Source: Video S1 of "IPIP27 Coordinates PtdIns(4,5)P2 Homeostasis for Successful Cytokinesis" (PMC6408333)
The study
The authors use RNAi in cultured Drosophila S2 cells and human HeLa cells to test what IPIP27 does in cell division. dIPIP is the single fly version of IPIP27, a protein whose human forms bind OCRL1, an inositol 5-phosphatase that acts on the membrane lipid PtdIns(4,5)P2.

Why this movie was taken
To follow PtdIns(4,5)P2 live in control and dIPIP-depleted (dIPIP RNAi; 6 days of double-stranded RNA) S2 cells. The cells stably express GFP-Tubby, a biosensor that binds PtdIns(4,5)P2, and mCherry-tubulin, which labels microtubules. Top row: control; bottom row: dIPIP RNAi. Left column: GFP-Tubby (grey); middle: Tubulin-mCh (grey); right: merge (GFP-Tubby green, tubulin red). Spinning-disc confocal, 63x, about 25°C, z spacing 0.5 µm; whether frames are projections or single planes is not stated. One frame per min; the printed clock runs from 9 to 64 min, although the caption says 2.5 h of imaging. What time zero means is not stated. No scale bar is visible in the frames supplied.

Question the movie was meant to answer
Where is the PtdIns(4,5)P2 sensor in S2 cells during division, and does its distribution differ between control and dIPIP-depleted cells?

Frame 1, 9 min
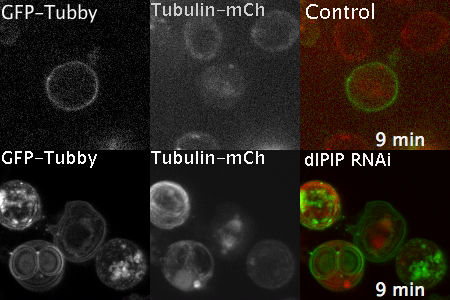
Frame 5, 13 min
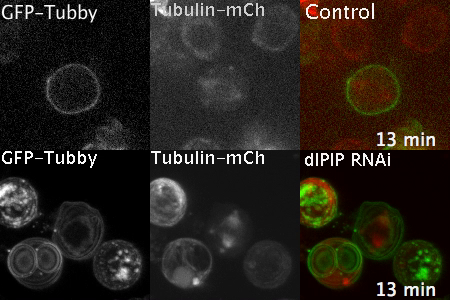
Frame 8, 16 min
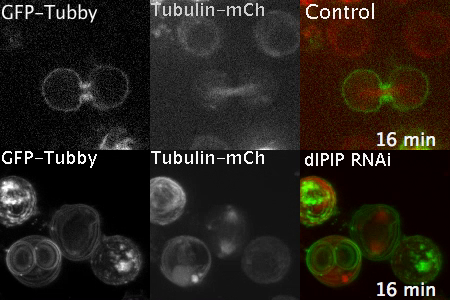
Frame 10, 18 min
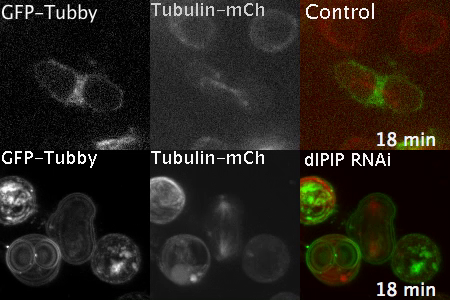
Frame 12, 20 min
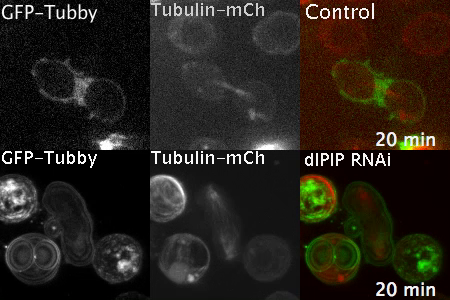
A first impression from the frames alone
A sensor-bright spot sits at the future bleb site before anaphase and then rides in that lobe. Frames: at 9 min a small spiky protrusion lies on this flank, and at 10-16 min a bright GFP-Tubby spot sits at the same edge. At 18-20 min the bulge rounds up into a lobe there with a bright spot inside, and a spot remains in the lobe to 64 min, dimming at times. Notes 4 and 12 treat the spot as a feature of the lobe; its apparent earlier presence suggests the lateral bleb site was marked before contraction. Inference: it could be a PtdIns(4,5)P2-rich endosome or a membrane remnant of an earlier division (such as a midbody remnant) that locally weakens cortical attachment. A chance coincidence, or a particle stuck to the surface, remains possible.

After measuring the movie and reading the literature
Bright spot stays put while bleb moves away
In one dividing fly cell, a bright membrane-lipid-sensor spot is a lasting object, but it keeps its place among immobile specks while a bleb moves off it and back, so it looks anchored to something beneath, and nothing shows that it chose where the bleb formed.

When dIPIP-depleted fly cells divide, their equator throws out large blebs. The first reader saw a bright PtdIns(4,5)P2-sensor spot on one flank before anaphase, then in the lobe that formed there, and proposed that the spot had marked the bleb site. The tests that would decide this, raw z-stacks and many cells, are not available: everything here is one spot in one cell.

The spot is real and most simply one object. It is tracked in 56 of 56 frames, makes a continuous line in drift-corrected kymographs, and is the strongest of 13 persistent puncta on or beside the cell before anaphase. It has no tubulin signal.

But it does not ride in the lobe. The panel drifts by up to about 9 pixels, which makes the spot appear to travel. Dim specks in the empty space beside the cell give an internal ruler, and they hold nearly constant offsets from it, in the longest case over 53 frames. The decisive moment is clock 22 to 29 min. The lobe swings away and the spot stays, on or just beyond the lobe's lower edge; then the lobe falls back over it and it looks internal again. Over the seven frames with usable fits the lobe moves 11.7 pixels and the spot 1.7, with a slope of 0.014 where riding predicts about 1.

The surroundings suggest what it may be. The small spiky protrusion of the first frames retracts and leaves specks. The spot could be a brighter foot of that sort, or debris stuck to the chamber; mitotic mammalian cells are known to stay tethered by fibres anchored at their tips. Nested outlines suggest projections, in which an object under a lobe would look inside it; the Methods state only z spacing.

Several measurements speak against a wholly inert, fixed particle. The spot moved about 3 pixels outward with the bulge in frames 7-10 and dimmed; its offset to one speck changed by about 2 pixels between early and late frames; its peak nearly doubled at frames 20-21. Contact with the overlying membrane or a height change would explain these; neither was measured.

The coincidence needs no cause. The spot sits at the equator, where the paper finds blebs in about half of depleted cells, and other lobes form in this cell without an evident similar spot. In the supplement's sensor series, 0 of 2 blebbing cells under related depletions show a rim spot beforehand, though those look like single planes. The paper neither reports nor plots the spot in the parts examined.

Verdict: genuine spot; riding is an appearance made by drift and overlap; marking of the bleb site is unsupported.

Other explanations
1. PtdIns(4,5)P2-rich endosome or vacuole carried in the lobe: about 7%. For: looks internal in frames 11-14 and from 20; the paper reports such vacuoles. Against: slope 0.014 with lobe motion; at or outside the lobe edge in frames 15-19.
2. Midbody remnant or particle held on the cell surface: about 13%. For: edge position, and the frames 7-10 excursion with the bulge. Against: does not follow the lobe membrane in frames 14-21; no tubulin. A remnant stuck to the glass belongs to the best explanation.
3. Two different objects, early and late: about 10%, overlapping with the others. For: double, broadened look at frames 9-10, net 2 px offset change. Against: continuous kymograph.
4. The spot causally marks the bleb site (separate question from its identity): about 4%. For: it is the strongest persistent punctum before anaphase and the first lobe rises there. Against: 1 spot and 1 bleb; it is at the equator, where blebs are expected; at least 3 other lobes (top, right, lower) form in this cell without an evident edge spot of similar brightness, though their birthplaces were not traced back one by one.
5. Chance location: sufficient, as about 50% of depleted cells bleb, mainly at the equator.

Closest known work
Nearest: PMC7614879 (passages opened): mitotic cells stay tethered by retraction fibres anchored to the substrate at their tips, and fibres can break; same kind of anchored remnant, but mammalian, no lipid sensor, no bleb. Left as new: only that one such object happened to lie under a bleb, which is not a finding.
PMC6408333 (source, opened): same cells and phenotype, equatorial blebs and PtdIns(4,5)P2 vacuoles, no spot.
PMC4910015 (passages opened): caveolin-1/GM1 domains at the proximal end of retraction fibres in mitotic HeLa cells; differs in marker, organism and role (spindle orientation).
PMC5532237 (passages opened): Dictyostelium bleb sites predicted from contour geometry and membrane-cortex adhesion; no marked spot.
PMC11473597 (abstract only): vesicles at tips or junctions of retraction fibres, a possible identity for the specks.

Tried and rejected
First lobe circle fit locked onto the spot itself (distance/radius about 1 everywhere), discarded; repeated with the spot masked and only the well-fitted frames used for the slope. Speck A track jumped before frame 11, so only later frames count. Riding rejected by lobe-versus-spot displacement; stage drift removed with neighbour and specks. Tubulin-positive core looked for, not seen. Other movies lack the sensor. Searches on PIP2 bleb-site marking, retraction remnants and midbody remnants gave no match for a spot predicting a cytokinetic bleb.

